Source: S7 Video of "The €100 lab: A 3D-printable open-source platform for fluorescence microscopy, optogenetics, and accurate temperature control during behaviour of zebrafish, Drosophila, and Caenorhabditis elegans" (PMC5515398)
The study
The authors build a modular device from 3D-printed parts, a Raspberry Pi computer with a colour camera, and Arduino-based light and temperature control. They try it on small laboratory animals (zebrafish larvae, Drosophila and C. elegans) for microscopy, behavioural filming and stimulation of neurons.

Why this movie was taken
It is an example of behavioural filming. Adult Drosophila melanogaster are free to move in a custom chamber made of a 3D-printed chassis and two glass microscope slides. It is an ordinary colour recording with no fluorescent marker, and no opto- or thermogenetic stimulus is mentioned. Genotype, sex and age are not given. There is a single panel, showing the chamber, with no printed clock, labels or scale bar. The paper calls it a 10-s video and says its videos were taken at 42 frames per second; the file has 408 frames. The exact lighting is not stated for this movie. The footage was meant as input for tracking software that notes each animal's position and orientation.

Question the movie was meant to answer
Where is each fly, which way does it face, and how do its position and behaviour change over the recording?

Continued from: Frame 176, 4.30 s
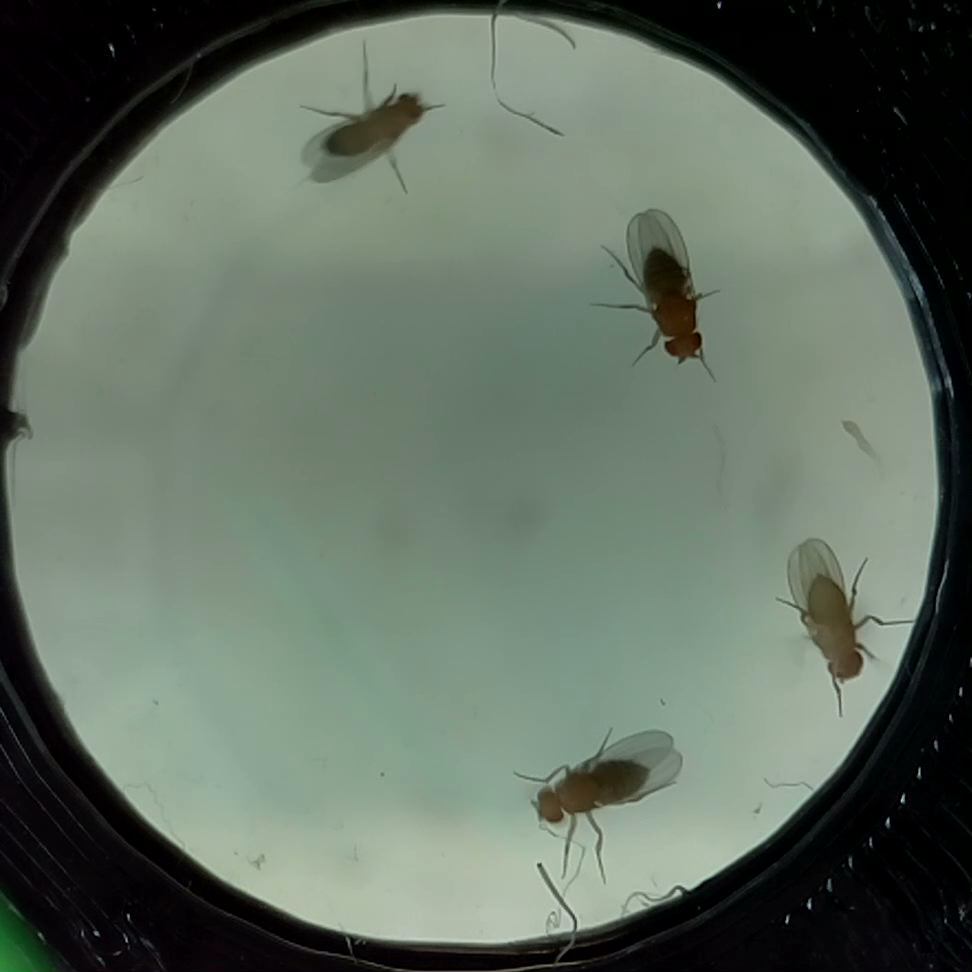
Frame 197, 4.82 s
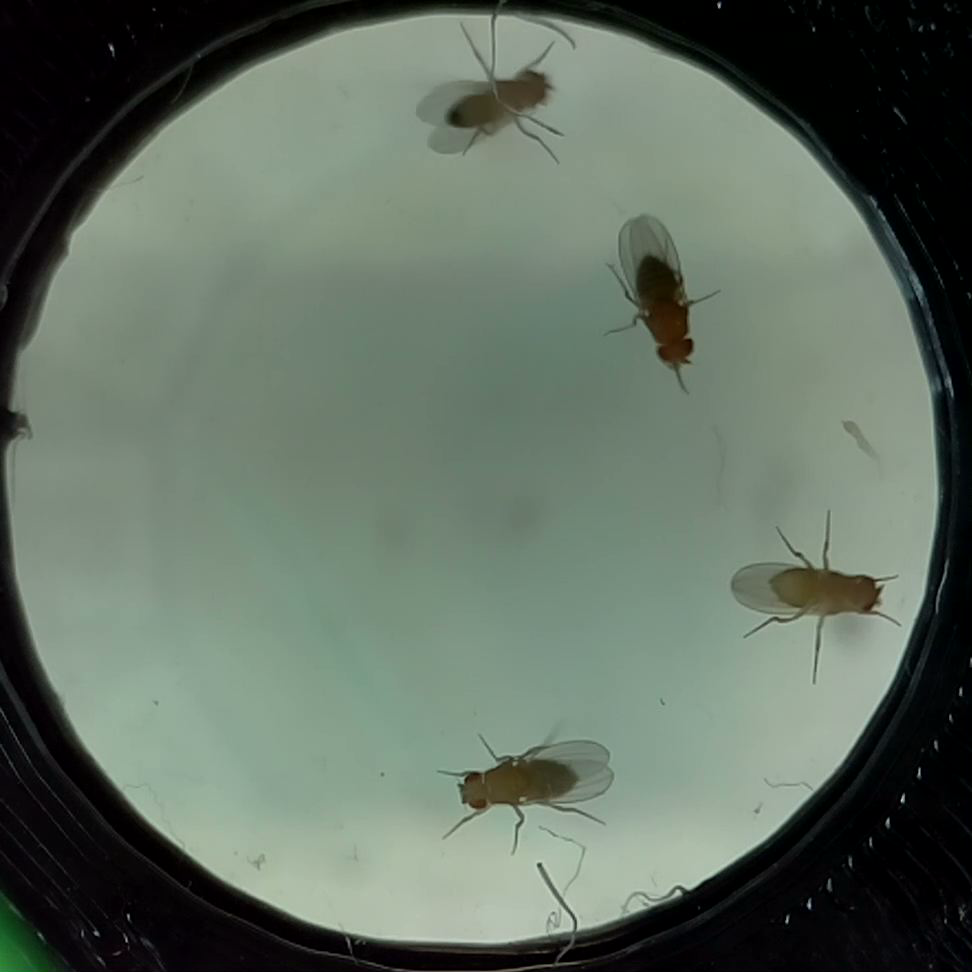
The former groomer makes the sharpest turn, pivoting about 75° toward the side where its middle leg had touched the wall. It first drifts slightly inward, then swings roughly 55° between 4.47 and 4.64 s and ends almost head-on to the edge. Its body centre shifts only about a quarter body length while its feet are re-placed, so descending commands probably drove opposite-side legs unequally. Because it turns into the wall, contact does not simply trigger wall-following here.

The fly at the fibres walks free, advancing about half a body length and straightening nearly 20°, fastest around 4.47-4.57 s. The thin fibre that its foreleg had been dragging is left behind by about 4.5 s, so its earlier pivot and first steps probably pulled the leg loose.

The small fly walks roughly a body length to the fibre the other wall-follower crossed, and pushes its head and thorax under it without stopping. Its sharply dark abdominal tip strengthens the male reading.

The righted fly stays almost in place and draws both forelegs together ahead of its head, perhaps to rub them; one view cannot confirm grooming.

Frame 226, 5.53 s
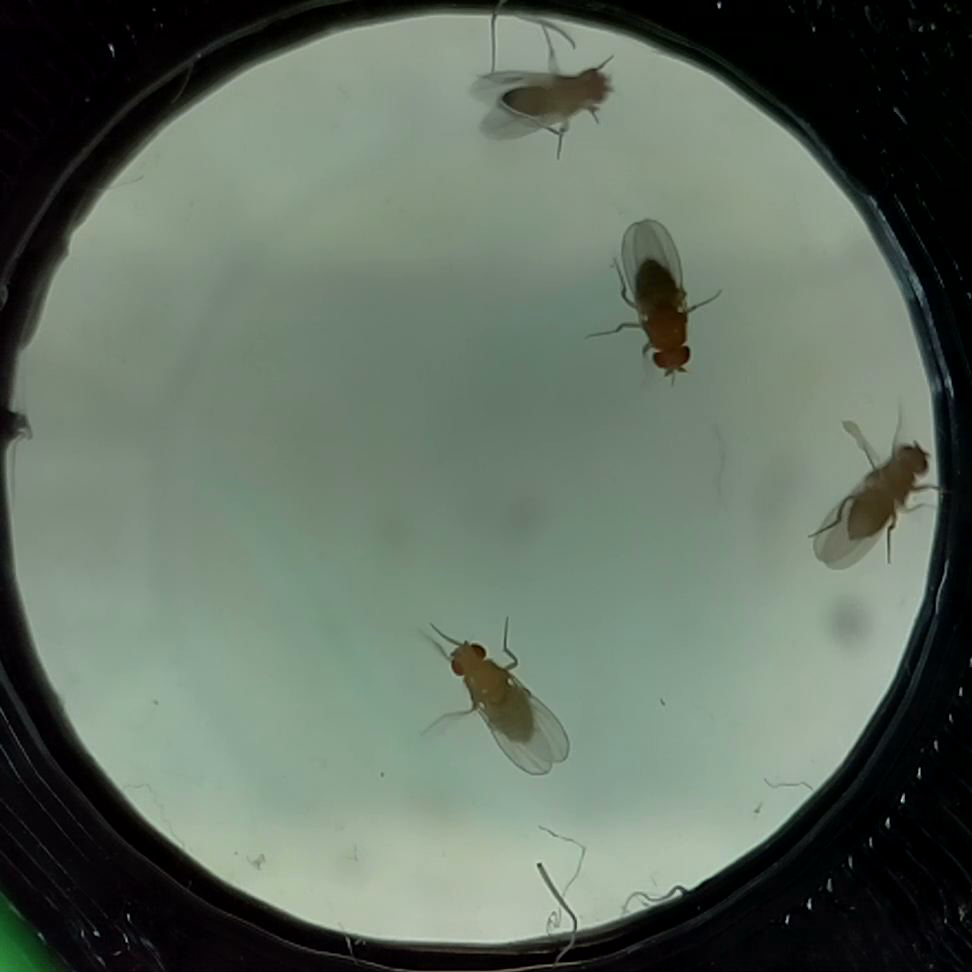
The former groomer meets the wall nearly head-on at about 5.06 s, then turns roughly 40° and walks along it, which again fits wall contact redirecting walking. This reverses its earlier course: it heads back toward the debris it had left behind, with an inner leg reaching it by 5.5 s.

The fly freed from the fibres instead turns inward by about 60°, mostly after 5.06 s, while advancing half a body length. Nothing visible forces this, so it is probably a spontaneous turn, and edge preference is not absolute.

The righted fly keeps its middle legs braced with little displacement while its forelegs, held together ahead until about 5.41 s, draw back beside its head. This strengthens the grooming reading; in other studies, flies alternate foreleg rubbing with head sweeps (PMC8694699).

The possible male draws his thorax clear of the fibre by 4.94 s, then nearly halts with it lying across his abdomen. His wings part widely and unevenly, but neither vibrates visibly and no fly is near, so tilt or contact with the fibre is likelier than courtship.

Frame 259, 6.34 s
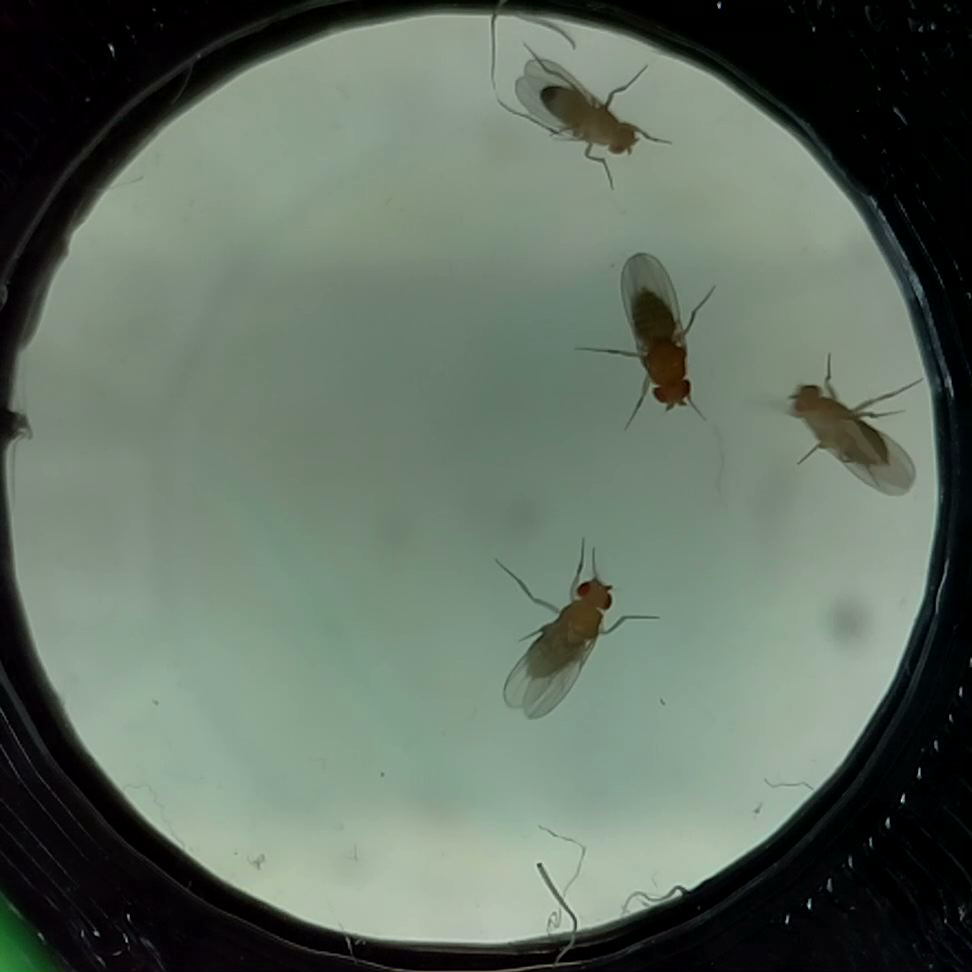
The flies are shifting from following the edge to turning inward, so wall guidance can evidently be overridden. The former groomer pivots nearly 90° away from the wall, mostly after 6.07 s, and now faces the righted fly about a body length away. It may have seen that fly, but a spontaneous turn explains this equally well. Its underside faces the camera, and it passes behind debris that stays in place, so it is probably walking on the camera-side glass.

The righted fly re-plants its forelegs by 5.65 s, and grooming then moves to the rear. A hind leg is drawn forward against the middle leg of the same side near 5.65 s, sweeps back along the wing edge, and comes forward again near 5.9 s. In other work, grooming progresses from head to rear (PMC8694699). The fly advances about a quarter body length after 5.80 s.

The fly freed from the fibres turns steadily by about 75°, continuing its earlier rotation in the same direction, while gaining just over half a body length.

The possible male remains tilted until about 5.95 s, then swings some 40° inward. Its legs spread to both sides and its wings come together, favouring tilt over courtship. A fibre still reaches its hind leg and may be snagged.

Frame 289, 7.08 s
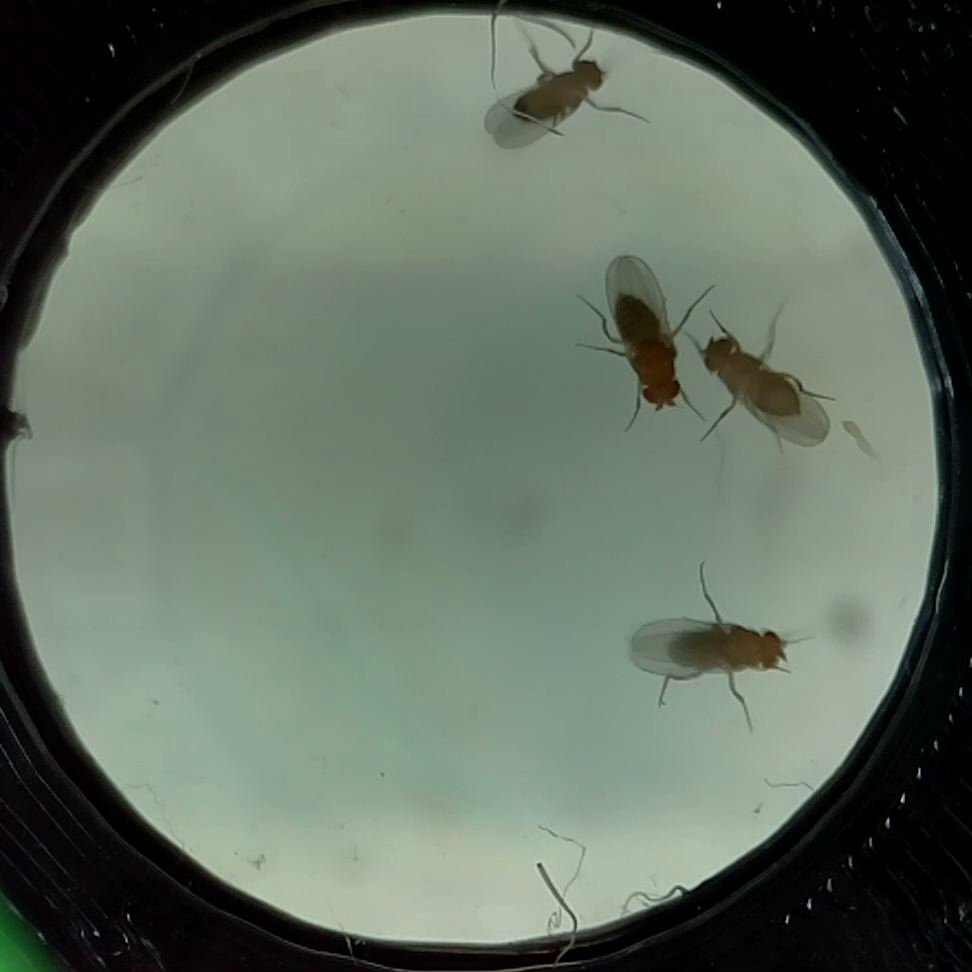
A close encounter begins as the former groomer walks up to the righted fly, which strengthens the idea that it had detected it. It advances about half a body length by 6.58 s, swinging roughly 25° toward the other fly's head, then holds until about 6.83 s with its reaching foreleg overlapping the other's. In other work, taste bristles on the forelegs sample cuticular pheromones at such contacts. Here, though, one fly shows its underside and the other its back, so they probably stand on opposite glasses and their legs may overlap without touching. The former groomer then turns about 25° back, bringing its head beside the other's thorax. No wing extension or lunge appears.

The righted fly stays still until about 6.83 s, then shifts slightly away over planted front and middle feet while swinging its far hind leg forward, perhaps responding to its neighbour or resuming hind-leg grooming.

The fly freed from the fibres curves about 55° wallward, walking nearly a body length. The possible male pivots about 60° back toward the wall, mostly after 6.58 s. The fibre end stays put as it turns, which weakens my snagging idea.

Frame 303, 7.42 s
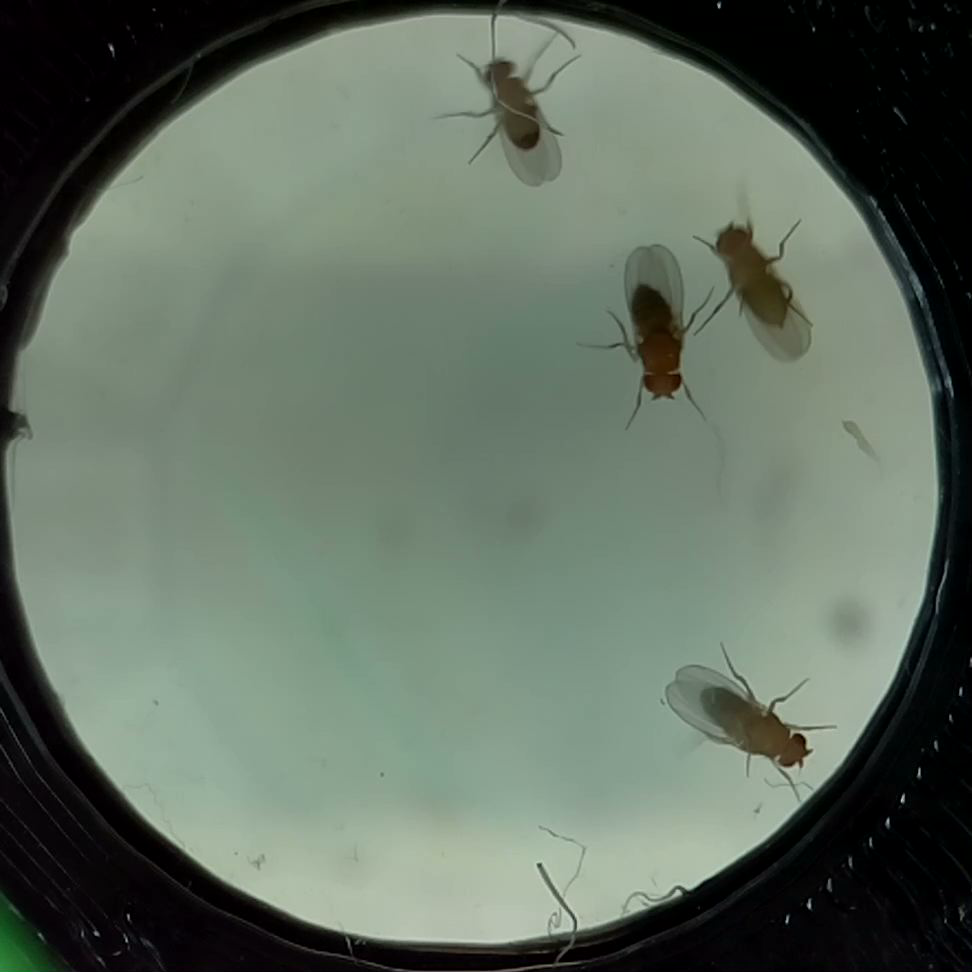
The encounter ends without visible courtship or aggression: the former groomer walks past the righted fly rather than stopping to inspect it. It advances about two-thirds of a body length, mostly after 7.13 s, while turning roughly 20° away and re-placing its forelegs. If it sensed the other fly by sight, smell or touch, nothing it detected held it there.

The righted fly holds its position until about 7.30 s, then swivels about 10° over planted forefeet, bringing its abdomen toward the passing fly. Its far hind leg is again drawn forward to the middle leg by 7.42 s, so hind-leg grooming is a likelier reading than withdrawal from touch.

The possible male pivots about 80° with only a third of a body length of displacement, continuing its earlier rotation through and beyond facing the wall. The fibre crossing its body stays put, further evidence against snagging.

The fly freed from the fibres turns more abruptly, making most of a 30° turn between 7.13 and 7.20 s, then walks wallward, gaining half a body length in all. This burst-like turn probably reflects a brief descending steering command.

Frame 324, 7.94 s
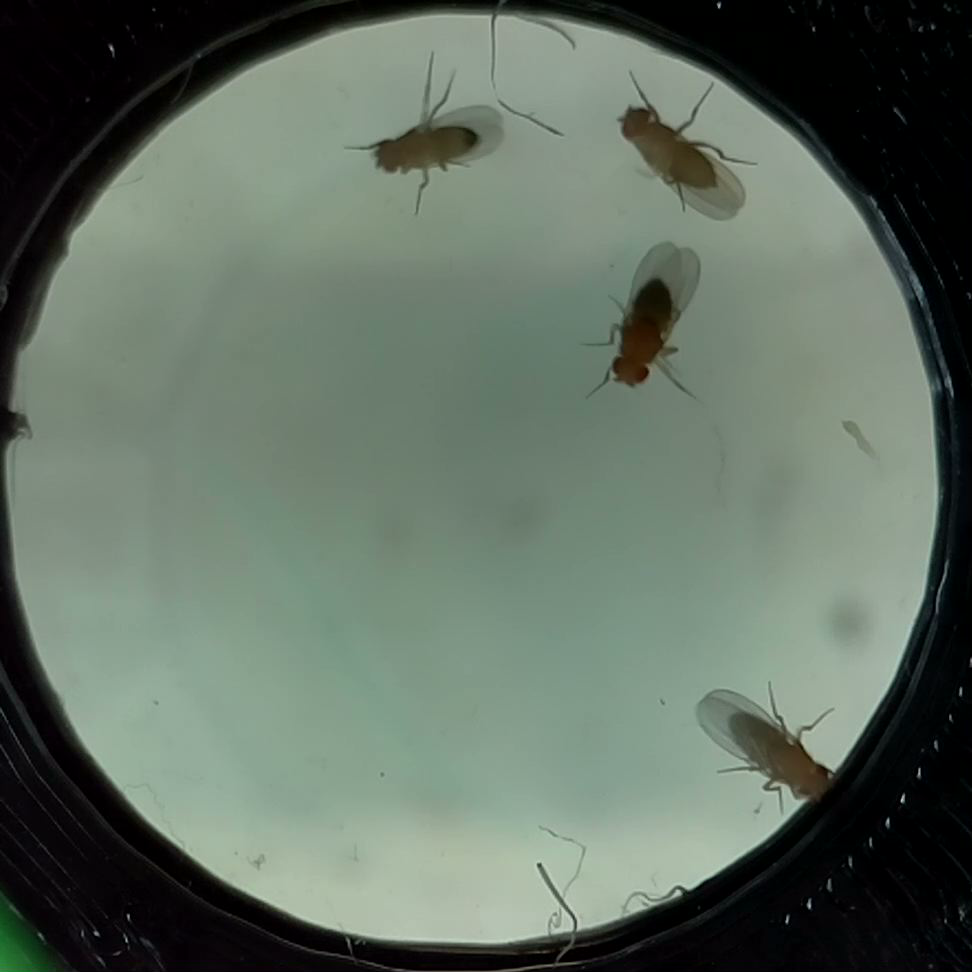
The encounter dissolves as the former groomer walks steadily away, advancing about one body length toward the edge. It turns roughly 20° along the curve of the wall, mostly after 7.76 s. The righted fly does not chase it. It opens mainly the wing on the neighbour's side between about 7.50 and 7.59 s and closes it by 7.64 s. Hind legs lie under the opened wing and along the other one at that moment, and a hind leg had just been rubbed on the middle leg, so a grooming sweep is the likeliest cause. It is too brief and narrow to suggest courtship song, though a flick prompted by the neighbour is not excluded. The fly then pivots about 40° after 7.76 s while re-placing a blurred foreleg.

The possible male turns about 80° more in the same direction, mostly by 7.67 s, until roughly parallel with the wall. It has now reversed its course along the edge by turning through the wall side, and it walks clear; the fibre remains in place, so obstruction was not holding it.

The fly freed from the fibres reaches the wall by about 7.76 s and stops with its head at the edge, again consistent with contact pausing walking.

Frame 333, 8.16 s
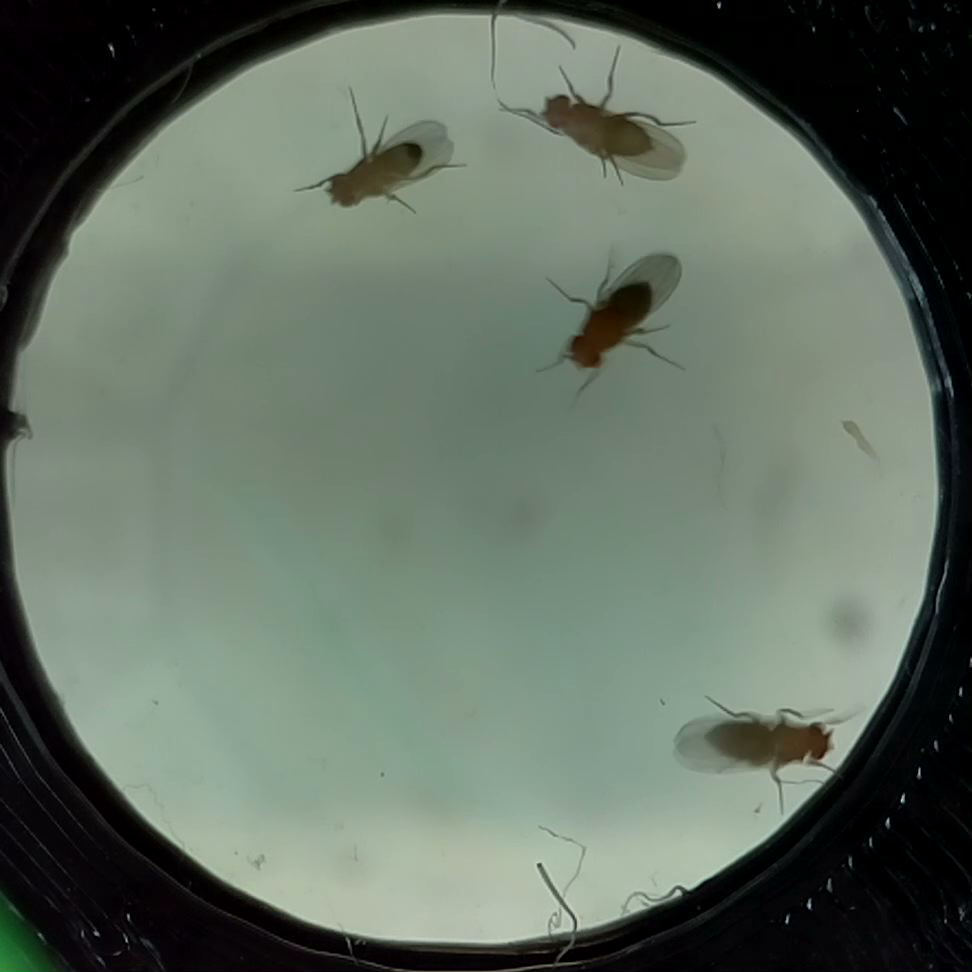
The fly stopped at the wall now backs off slightly and turns, again showing contact redirecting walking after a pause. Its head withdraws about a seventh of a body length by 8.06 s, then it swings roughly 35° toward a course along the edge, mostly between 8.08 and 8.16 s, with its forelegs still extended wallward. In other work, "moonwalker" descending neurons drive backward walking when flies meet obstacles (PMC7710706); here the retreat is so short, and the visible middle feet hold their places so well, that the fly more probably leaned back over planted feet.

The former groomer keeps walking, gaining about half a body length and turning about 15° along the wall's curve. Its forelegs and head now reach the fibre the possible male cleared. That male walks about 0.4 body length, also turning about 15° with the wall, so it has fully resumed wall-following, now in the opposite direction to before.

The righted fly turns about 20°, mostly by 8.01 s, while shifting a fifth of a body length and re-placing several legs. A foreleg curls beside its head at 8.11 s, then reaches out blurred, probably a step rather than renewed grooming.

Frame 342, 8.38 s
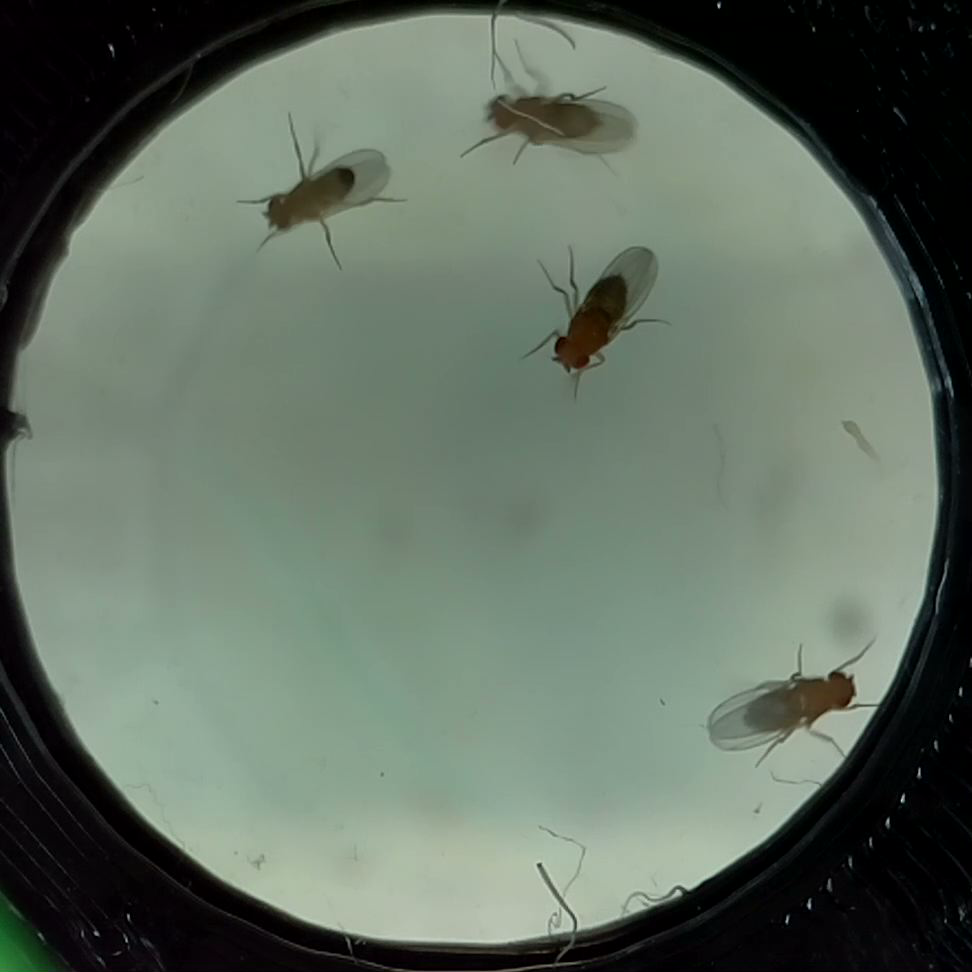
The fly at the wall now turns its pause into stepping along the edge, a third case in which wall contact redirects walking. Its inner middle leg swings forward by 8.23 s, and that foot then holds its place through 8.38 s while the body pivots about 20° and advances roughly a quarter body length past it. The wall-side foreleg reaches the edge and the inner foreleg is re-placed ahead by 8.38 s. A prolonged inner stance would help rotate the body, as in the former groomer's earlier turn; load sensors in the planted leg probably help sustain it.

The former groomer walks about 0.4 body length under the fibre, which shows as a pale line across its back and stays nearly in place. It turns about 20° along the wall, mostly after 8.30 s, so the fibre neither stops nor snags it. The possible male steps on about half a body length with little change of heading. The righted fly merely pivots slightly while re-placing its forelegs.

